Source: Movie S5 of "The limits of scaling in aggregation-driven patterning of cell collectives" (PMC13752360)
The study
The authors dissociate tailbud and posterior presomitic mesoderm tissue from E9.5–E10.5 mouse embryos, culture the cells on fibronectin-coated areas of defined size, and image them by confocal microscopy to ask how the pattern of the posterior fate marker Brachyury (T) depends on the size of the system.

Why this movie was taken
It belongs to a time-lapse set on small micropatterned disks that confine the attached cells. No drug treatment is mentioned. Blue is the T reporter (T gene activity); gray is H2B-mCherry, a constitutively expressed nuclear label present whether or not T is on. The layout is six separate disks: top row, three examples of 80 µm diameter; bottom row, three examples of 160 µm diameter. One frame every 5 min; the printed clock counts from tissue dissociation and runs from 200 to 895 min. Scale bar 50 µm. Whether each panel is a single optical slice or a projection is not stated.

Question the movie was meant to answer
How, if at all, do the distributions of cells and of T reporter signal change over time on a disk, and does this differ between the two disk sizes?

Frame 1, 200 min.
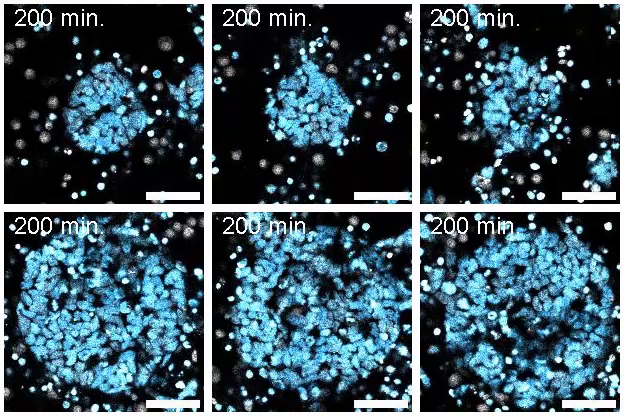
Nearly all the attached tailbud and posterior presomitic mesoderm cells are still in a posterior state 200 min after dissociation, with the T reporter on across every disk and no consistent centre-to-edge difference. In the embryo, Brachyury marks tailbud mesodermal progenitors, is sustained by Wnt and FGF signalling, and falls as cells leave the tailbud and mature into anterior presomitic mesoderm. Dissociation scrambles the cells' original neighbours and anteroposterior order, so any pattern that appears here must come from sorting, local signalling, the disk boundary, or a mixture of these. Reporter protein may also lag behind changes in T transcription.

The cells hold to the fibronectin and already fill roughly circular collectives, dozens of nuclei across the 80 µm disks and several times more on the 160 µm disks. The larger collectives are not yet evenly packed: nucleus-free gaps interrupt them, most clearly in the third, suggesting that attachment and cohesion are incomplete, although a gap in one optical plane could also hold cells above or below. Between disks lie scattered cells; the small, very bright nuclei are probably condensed and dying, while larger, dim H2B-mCherry nuclei show little T signal. The experiment asks whether confinement size determines how cells and T activity then redistribute.

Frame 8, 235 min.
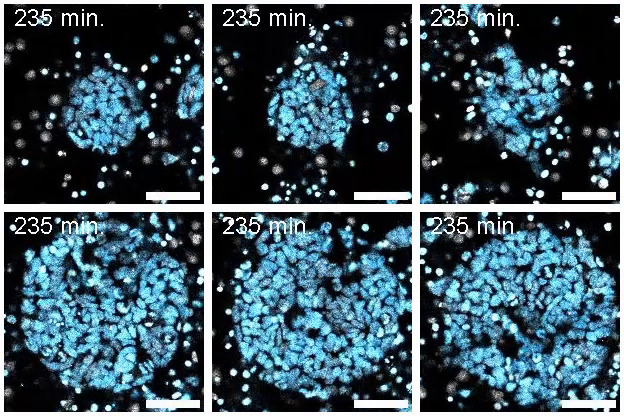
The cells are consolidating into more continuous collectives while remaining posterior: the T reporter stays on in nearly every attached nucleus, with no centre-to-edge pattern at either disk size. In the third 160 µm disk, nuclei close in from the surrounding mass and bridge much of the large gap, leaving smaller clefts. Filling this quickly most likely reflects crawling on fibronectin and new cell-cell contacts rather than growth, though cells entering the imaged plane from above could contribute. Some cells are nevertheless already cycling: near the middle of the same collective, H2B-mCherry condenses into a ring inside a cleared, rounded cell at about 215 min, probably prometaphase. Closure is not uniform, because the first two large disks still have openings that shift as neighbours rearrange.

The first 80 µm collective keeps a compact, rounded outline, whereas the third becomes more angular, drawing out extensions of T-positive cells at opposite ends as its loose periphery thins. Adhesion and cell pulling probably compete there with confinement. In the second, a T-low, H2B-mCherry-positive nucleus stands out near the edge, a lone exception rather than the start of a pattern.

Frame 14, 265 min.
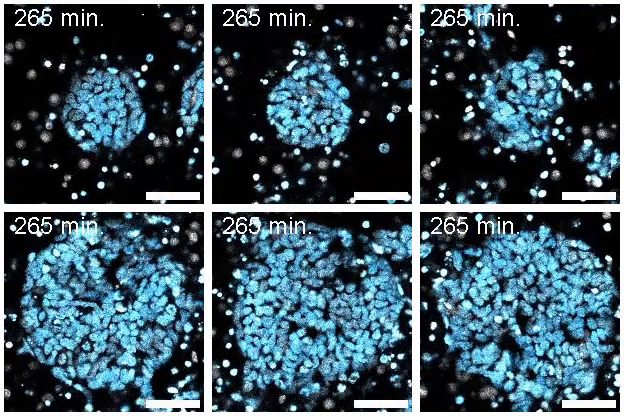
The third 80 µm collective has pulled itself back into a rounder island, so cohesion and confinement are now winning over spreading. Its upper extension first lengthened, then was drawn in between about 245 and 250 min, while the lower one thinned to a strand and was gone by 255 min. Retraction this fast suggests actomyosin tension pulling through cell-cell contacts once weak grip beyond the fibronectin gave way, although a strand could also have snapped or left the imaged plane. The other two small collectives stay compact and rounded.

The 160 µm collectives are still remodelling. In the first, the openings narrow and then reappear as neighbours shift, and the second still has small openings near its middle; the third has packed more evenly, its long cleft reduced to smaller gaps. These cells evidently still move and exchange contacts. The T reporter remains on throughout, with no stable radial pattern at either size, so shape is settling before any visible change in fate.

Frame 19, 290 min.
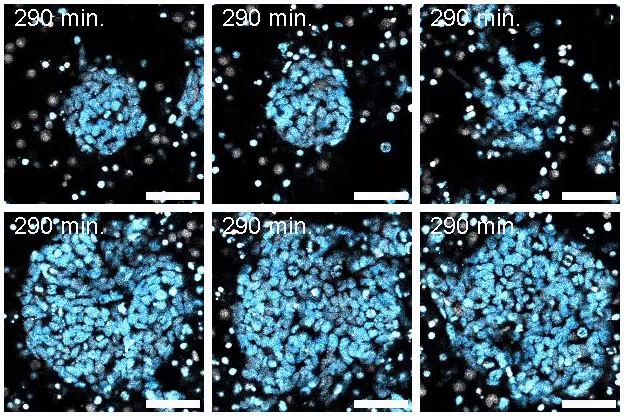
The posterior cells keep dividing as they rearrange, now in several places at once. In the third 160 µm collective, H2B-mCherry resolves condensed chromosomes in several cells, and by 290 min one near the edge shows two parallel chromosome sets separating, most likely anaphase; a similar paired figure appears near the edge of the first 80 µm collective at about 275-280 min. These few divisions show that at least some cells are healthy and cycling, but are too few to explain the packing. Gaps in the second and third large collectives shrink mainly, I think, through continued crawling and contact formation, while the first keeps its deep notch.

The third small collective is irregular again, regrowing an upper extension and loosening along its left side, so my earlier view that cohesion and confinement were winning was premature. The first also sends out a thin, T-positive strand, perhaps a cell probing beyond the fibronectin. Despite isolated T-low nuclei, reporter signal remains widespread, without a radial pattern at either size.

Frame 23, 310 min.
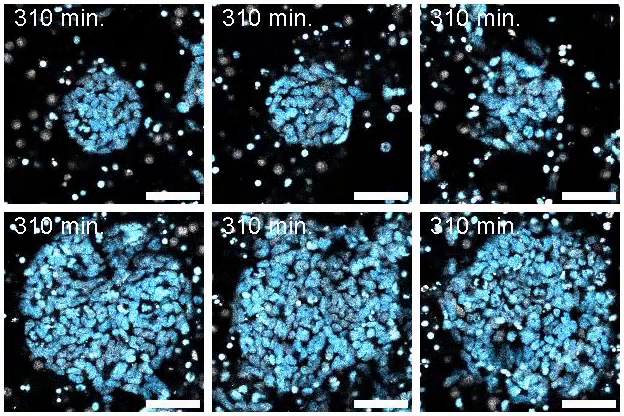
The posterior cells are tightening into more cohesive collectives by exchanging neighbours and drawing in loose edges, still without visibly changing fate. In the first 160 µm disk, nuclei close the central cleft within about 10 min, leaving the deep notch at the margin. Closure this fast fits crawling and new adhesions better than division, though mitotic figures continue in the third disk, where an opening persists at lower left.

The first 80 µm collective withdraws its thin strand by about 300 min and becomes nearly circular, and the third shortens its upper extension while its left flank stays ragged. In the second, elongated nuclei line the right margin, then T-positive cells protrude there from about 305 min. Edge tension probably aligns these cells, while incomplete confinement lets some probe outward.

T-low nuclei persist near the margins of the second small and third large collectives, and a few lie deeper in the latter. They remain scattered, so neither disk size yet has a radial T pattern.

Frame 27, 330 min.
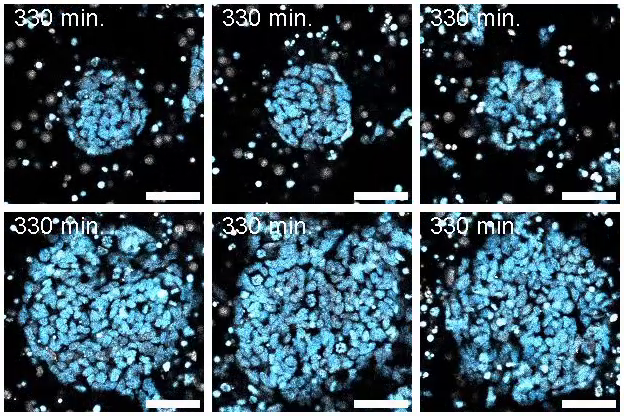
The collectives are pulling in their margins again, so most of the outlines now follow the disks more closely while the cells stay posterior. The third 80 µm collective changes most: its ragged left flank and upper extension shorten over about 10-15 min, leaving a smaller, rounder island by 325 min with clefts still inside it. Given its earlier regrowth, this is probably another round of protrusion and contractile retraction, though some loose cells may have detached. The second withdraws its right-hand protrusion by 315 min, and elongated nuclei still line that edge.

In the 160 µm disks, cells fill much of the third's lower-left opening and crowd into the first's notch, most likely by crawling. Ring-like condensed chromosomes, probably prometaphase, show that division continues.

T-low nuclei now form small off-centre patches in the second and third small collectives. They may be losing posterior fate or simply lie differently in depth. Neither disk size shows a radial T pattern.

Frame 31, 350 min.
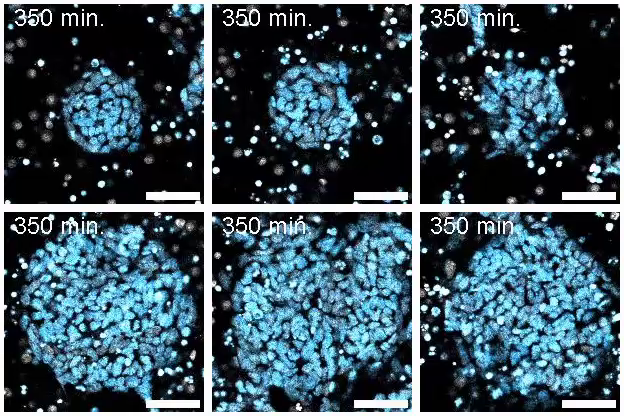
The posterior cells are closing internal gaps while their margins keep remodelling, so cohesion is increasing without a settled outline. In the third 80 µm collective, the clefts left by the last retraction mostly fill by 340-345 min, as nuclei crowd together and a few elongated cells reach out along its lower edge. Crawling and renewed contacts probably explain this, although cells piling up in depth could also hide gaps. The first stays smooth and compact; the second loosens at its right shoulder, where T-positive cells project by 345-350 min.

Among the large collectives, the first largely fills its persistent upper notch by 350 min, while its lower margin draws into an arc, probably under tension. In the second, a condensed plate at 340-345 min suggests metaphase. Beside the third small island, a nucleus breaks into bright H2B-mCherry fragments by 350 min, supporting death among loosely attached cells.

T-low nuclei remain patchy and off-centre, with no radial pattern at either size.

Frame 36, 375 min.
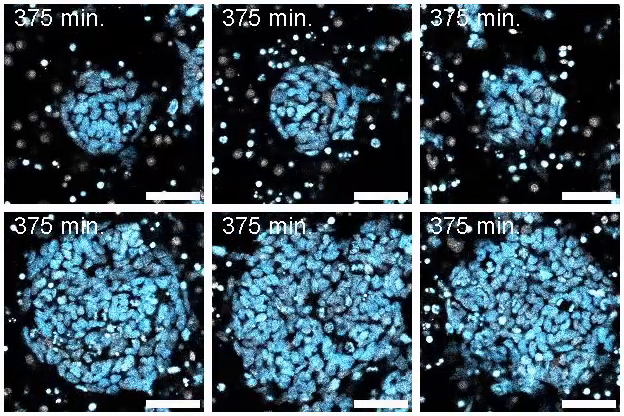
The posterior cells are drawing in loose margins at some sites while probing outward at others, so cohesion keeps winning locally but not for good. In the third 80 µm collective, the elongated cells along the lower left retract or separate by about 365 min, leaving a compact, rounder island with a few T-positive cells stranded outside. The first, until now the smoothest, loosens instead: cells project from its lower right from about 355-360 min and its upper right becomes ragged. The second pulls in its right bulge, then sends out a thin new extension by 370-375 min.

In the first 160 µm disk, the lower tail still reaches outward at 370 min but is drawn back to a short corner by 375 min, and elongated nuclei curve along the rim, consistent with edge tension. Internal gaps still open, including one near the second's centre from 360 min. There, a ring-like figure at 350 min becomes paired chromosome sets at 355 min, probably prometaphase proceeding to anaphase.

T reporter remains widespread, with scattered T-low nuclei and no radial pattern at either size.

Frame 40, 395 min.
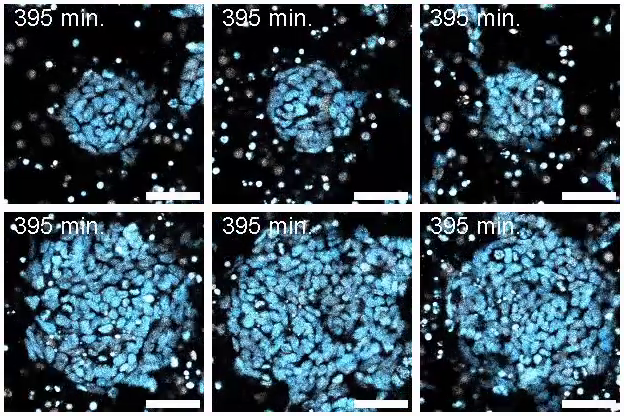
The collectives are closing internal gaps and still reshaping their borders. In the second 160 µm disk, neighbours narrow the central opening from about 380 min, leaving only small clefts by 395 min, probably by crawling and making new contacts. Division continues there: a ring of condensed chromosomes at 375 min narrows to a plate by 380-385 min, consistent with prometaphase reaching metaphase, while paired chromosome sets at 375 min separate into two daughter nuclei by 380 min.

The first 160 µm collective loses its smooth left and lower rim, so the curved edge I attributed to tension was temporary. The first 80 µm island regains a rounder outline, whereas the second keeps its right-hand extension and opens a cleft beside its T-low nucleus. T-positive cells outside the third form a trail reaching its upper left by 395 min, perhaps migrating together.

A lower-T cluster persists just off-centre in the second large disk. It could mark early loss of posterior fate or a depth difference; one patch is not yet a radial pattern.

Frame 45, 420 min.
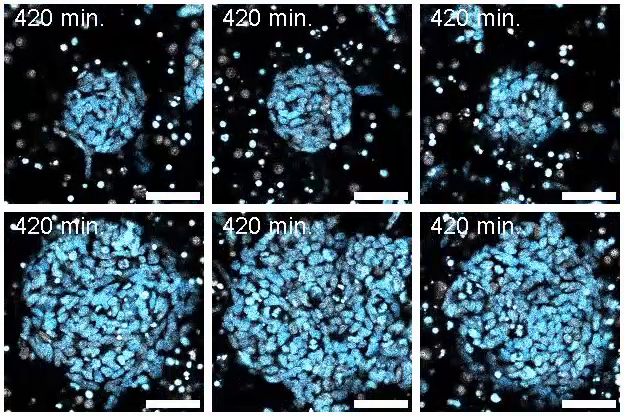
The small collectives are rounding up by cutting or losing their loose links, so cell-cell cohesion again dominates within the islands. The second 80 µm collective changes most: its cells close the cleft beside the T-low nucleus, and its right-hand extension thins and separates by about 415 min, leaving a T-positive cell or small group outside a nearly circular rim. Cortical tension and stronger adhesion would explain this together. The third loses its connection to the upper-left trail by 400 min and becomes more compact, so that trail did not feed lasting growth. The first is compact too, but sends a thin T-positive strand downward from 405 min.

The 160 µm collectives keep exchanging neighbours and dividing, with small clefts still opening and a less regular rim. In the second, the lower-T cluster stays near the centre, at about four fifths of the disk's mean T level relative to H2B-mCherry, despite the neighbour exchange around it. In the first, nuclei along the lower-left margin have also become dimmer in T than the interior. These are local patches, and T stays widespread without a radial pattern at either size.

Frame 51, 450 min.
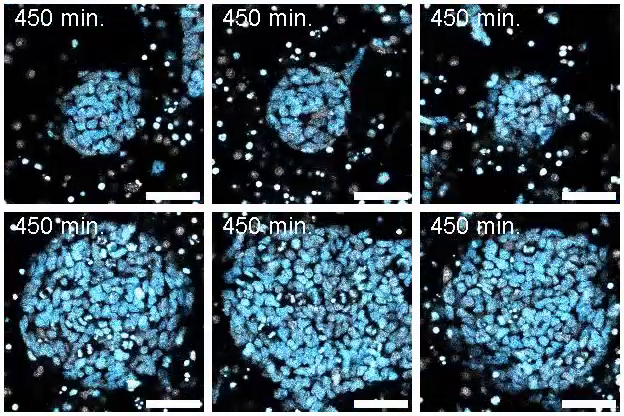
The large collectives are rounding up, with posterior cells drawing uneven margins into smoother arcs. In the third 160 µm disk, the cells forming the upper bump are absorbed by about 440 min, and neighbours fill the clefts along its left side. The first regains a nearly circular rim by 450 min, with elongated nuclei along parts of it. Contractile tension along the edge plus crawling beneath would explain both. Division continues: in the third, paired chromosome sets separate around 430 min, and a ring-like figure near the top at 450 min suggests prometaphase.

The second 80 µm collective again escapes its boundary. Its right flank straightens between two points by 440 min, then T-positive cells extend from the upper point toward cells outside within 10 min. Inside it, what looks like the same T-low nucleus moves almost 20 µm inward from the right flank, still T-low, so a cell can apparently carry its T state through the crowd. The first withdraws its lower strand.

Lower-T nuclei remain near the second large disk's centre and along the first's lower-left margin, now about a fifth below its interior. Reporter signal remains widespread, without a clear radial pattern at either size.

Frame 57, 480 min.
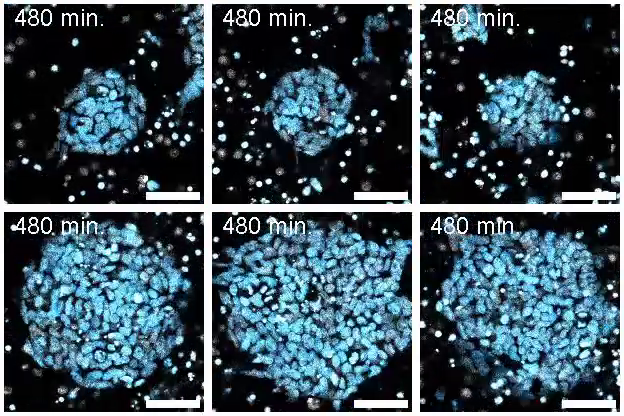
The small collectives are rounding up under apparent edge tension but not holding that shape. The second 80 µm island loses its link to outside cells by 455 min and keeps a smooth, nearly circular rim, with elongated nuclei lying along it, until about 470 min. Its lower interior then loosens, and a faint strand hangs from its base by 480 min. The quick break fits contractile retraction, though the link could also have left the imaged plane. The first draws out T-positive cells at its lower left from about 455 min, thinning them to a strand as internal clefts open.

In the large collectives, the second absorbs or sheds its lower tail by about 460 min, then extends cells from its left side while a small central opening appears. The first and third lose some of the roundness I described at 450 min, and the third opens clefts at its lower left. Crawling and changing contacts therefore keep remodelling the margins. T reporter remains widespread, with no radial pattern at either size.

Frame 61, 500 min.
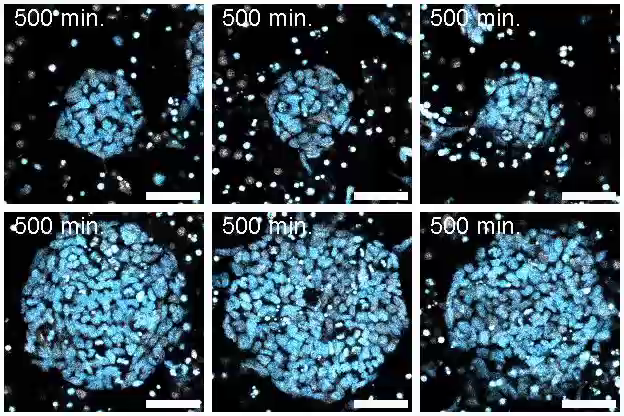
The second 160 µm collective is rounding up again as its posterior cells give up their outer links. Cells on its left side draw in by about 490 min. At its upper right, the broad corner narrows to a tip that is nearly cut off by 495-500 min, while the flank below swells from a concave edge into a smooth arc. Edge tension, with cells crawling into the bay, would explain both changes. The central opening nevertheless persists, so a rounder rim does not require a sealed interior. The third large collective also smooths its left margin, but stays loose below.

The small islands keep probing. The second extends a T-positive strand from its base by 500 min, and the third joins cells to its left. In the first, a condensed figure near the top resolves into paired chromosome sets around 490-495 min, probably anaphase.

Lower-T nuclei remain beside the second large disk's opening, making a local difference more plausible, but no radial pattern is clear at either size.

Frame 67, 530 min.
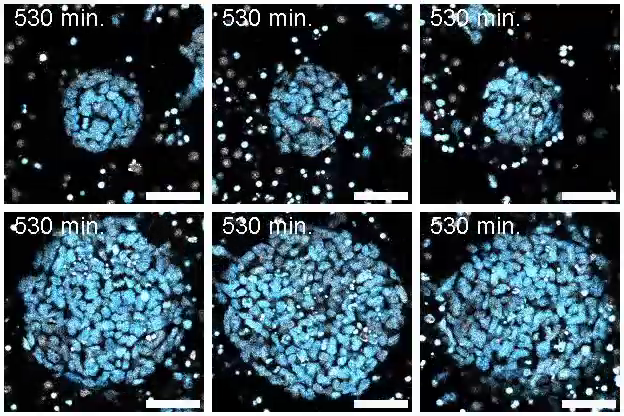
All three small collectives have pulled back into compact islands, and this time they round up together, as expected if cell-cell adhesion and edge tension outcompete weak grip beyond the fibronectin. The first loses its lower-left point and strand by 505-510 min, then becomes nearly circular. The second takes in or sheds its basal strand by about 505 min. The third breaks its link to the cells on its left by 510 min, but stays angular until about 525 min. Earlier rounding was temporary, so this may not last.

In the second 160 µm disk, neighbours close the central opening within 10 min, by 510 min, probably by crawling into it. Its upper-right tip keeps an outer link until about 520 min, then gives way to a smooth arc by 530 min. The third remains loose below.

Lower-T nuclei persist near the second large disk's centre after the hole closes, so they are not just an effect of the opening, and the cells above them are dimmer in T than those at the base. The first keeps its own lower-T patch on the lower-left margin, about a quarter below its interior. Both have lasted more than an hour among moving neighbours, so T is becoming regional in these disks, though not radial at either size.

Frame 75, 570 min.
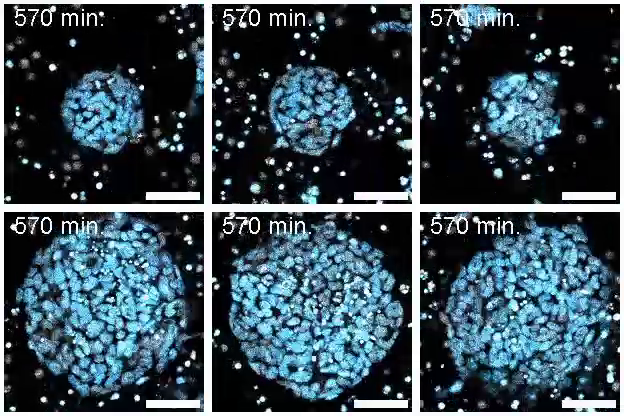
The large collectives are rounding up, as their posterior cells pull in corners and let go of outside links. The third loses its leftward point by about 545 min and gains a smooth left flank, though cells still bulge at its top by 570 min. The second draws its lower left into a corner beside a concave edge at 545-550 min, then springs back to a smooth arc by 555 min; that speed fits contractile recoil better than growth. The first becomes nearly circular by 570 min.

Two small islands keep the roundness reached at 530 min, and elongated nuclei line the second's rim, consistent with edge tension. The third reaches cells at its lower left around 550 min, loses that link by 555 min and turns angular, so its rounding again did not last.

Small bright H2B-mCherry bodies accumulate inside the second large collective, perhaps condensed dying nuclei. Lower-T nuclei persist from its centre toward its top, along the first large disk's lower-left margin, and around the T-low nucleus in the second small island's lower part. The first small island is also dimmer in T along its upper margin. Position now partly predicts T, but as one-sided patches rather than a shared radial pattern.

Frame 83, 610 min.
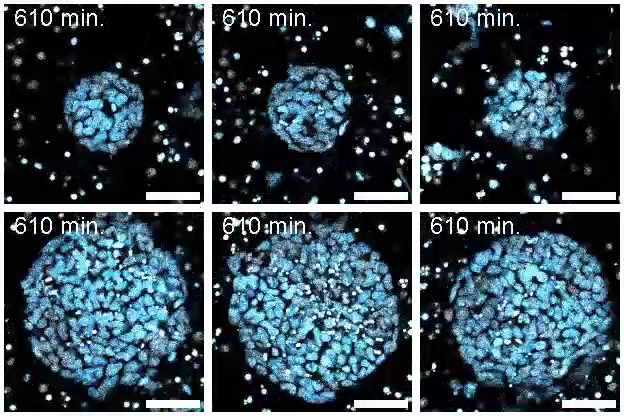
The third 160 µm collective is now pulling its upper margin into shape. The bulge of posterior cells above it narrows through 595 min and gives way to a smooth, nearly continuous arc by 605 min, while its lower edge stays loose. Gradual gathering followed by a quick finish fits contractile tension along the rim, with bulging cells crawling in or being shed. The second large collective goes the other way, its upper-left margin becoming ragged by 610 min as small bright H2B-mCherry bodies, probably dying nuclei, remain inside.

The first small island turns angular at about 585-590 min, then rounds up again. A cell in its middle divides: chromosomes condense by about 600 min and line up as a plate by 610 min, and the dark space around them is the rounded mitotic cell rather than a gap between cells. The second keeps its smooth rim until about 605 min, when cells widen its upper edge. The third loses its lower-left point after 595 min but keeps an upper-right corner.

Some rim nuclei in the first two small islands now look lower in T than interior ones, and the third is slightly higher in T on its left than on its right. The first large disk keeps its lower-T patch at the lower left. Flattening or depth could exaggerate these differences, so no radial pattern is established at either size.

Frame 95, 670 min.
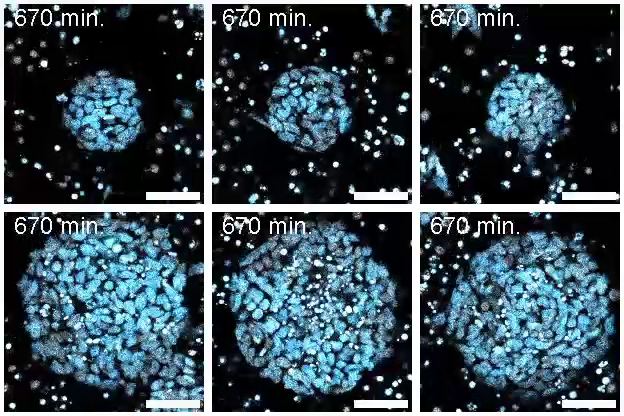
The T difference within the largest collectives is becoming easier to see. In the third 160 µm disk, many nuclei along the upper and left periphery now carry less T reporter than the interior, where T-high cells remain abundant. The first is also lower in T along its left and lower margin, widening the patch already present at its lower left. There the boundary is not closed either: from about 635-645 min a group of cells enters from beyond the disk, and by 670 min it has fused with the lower right. These newcomers are T-positive but carry only about three quarters of the interior's T level, so part of the lower-T rim arrives from outside. Resident rim cells may also be leaving the posterior state, or T-low cells sorting outward. In the second, small bright H2B-mCherry bodies, probably dying nuclei, crowd the upper-middle interior, and T is lower toward the top than the base.

The second's ragged upper-left margin smooths by about 620-630 min. In the first small island, another central cell rounds up, its condensed chromosomes forming a ring at 645 min and a plate by 650 min. The second extends a lower-left strand from 660 min, and the third rounds up while retaining faint cells below. The third is now T-higher on its left, whereas the first two are dimmer along parts of their rims, so no single pattern is shared.

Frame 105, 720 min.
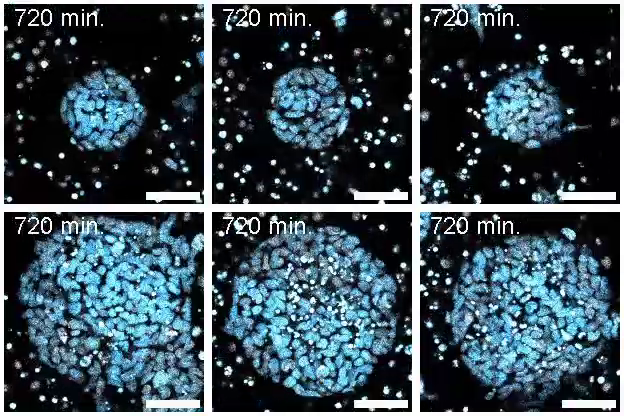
The first 160 µm collective is now separating into a T-high interior and a lower-T periphery. By 705-720 min its core is densely packed with T-high nuclei, while those along the left and lower margins keep H2B-mCherry but carry about two thirds of the interior's T level, and the group that fused at the lower right stays low too. This strengthens the edge bias I called tentative at 670 min. The third shows a weaker, patchier version; in the second, lower-T cells lie along the top and also around the probable dying nuclei, so its pattern is not simply radial. Cells at the rim may be leaving the posterior state, or T-high cells may be sorting inward as they crowd together; depth could still exaggerate the contrast.

The first large collective also closes its left-hand gap by 680 min, then extends cells at its upper right.

Among the small islands, the second loses its lower-left strand by 680 min and now holds a T-high cluster inside a dimmer rim, and the first hints at the same. The third is instead T-higher on its left, turns angular from about 710 min and has a thin rightward strand by 720 min. The small disks thus share no single pattern yet.

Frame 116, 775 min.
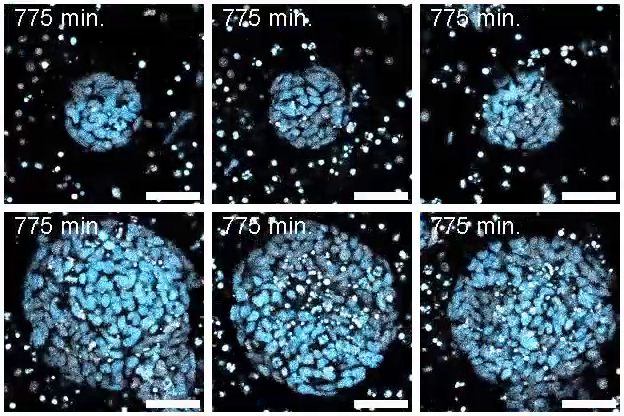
The T-high core of the first 160 µm collective persists while its rim becomes more contractile. The corner of cells at its upper right stays linked outward until about 765 min, then gives way to a smooth arc by 775 min, as in earlier recoils. Nuclei along the left and lower margins, and the group that joined at the lower right, keep H2B-mCherry but stay lower in T. The core's T level relative to H2B-mCherry is close to its starting value, whereas the lower-left margin has fallen by about a third. Sorting alone would only move cells of fixed T, so this favours loss of reporter in the rim cells, with sorting possibly helping.

The other large collectives are less concentric. The second rounds its left flank by about 740-750 min, yet its T-high cells lie mainly below and to the left, with lower T along the top and around the probable dying nuclei. The third keeps a T-high centre with lower-T cells on its left, while cells trail from its base by 775 min.

The third small island withdraws its rightward strand by about 740 min, but remains T-higher toward its upper left. In the second, T-high cells now reach the left edge, weakening the core-and-rim pattern I described at 720 min. The first is T-higher below than above. The small disks look more one-sided than radial, though not yet convincingly so.

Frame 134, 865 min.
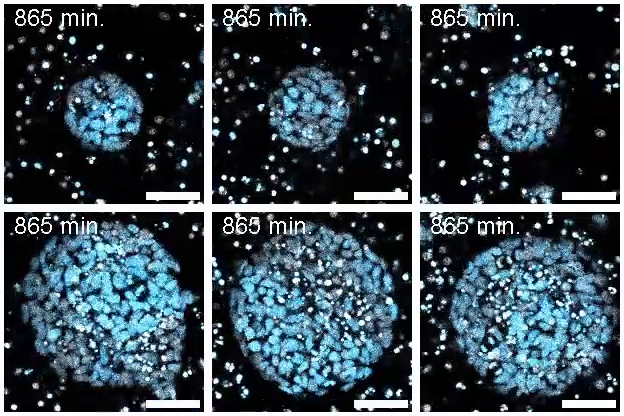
The third 160 µm collective now comes closest to a T-high core inside a lower-T rim. Its cells draw in the trail at the base by about 820-835 min, leaving a nearly circular outline, and by 865 min lower-T nuclei line much of its edge, although the core sits a little toward the right. The first keeps its T-high interior, but that domain reaches the right margin, where cells project by 865 min, while lower-T cells hold the left and base. The second keeps lower T along the top and right, and higher T at the left and base. A boundary cue alone would not readily explain that asymmetry, so sorting from different starting mixtures, or local signals among neighbours, probably contributes.

Small bright H2B-mCherry bodies, probably dying nuclei, also gather at the first's lower right.

The small islands stay compact. The third loses its ragged top and remains T-higher on its left; the first is T-higher below than above, whereas the second is mixed. One-sidedness is therefore more credible at 80 µm, but the second large disk is just as one-sided, so it is not a property of the small disks alone.

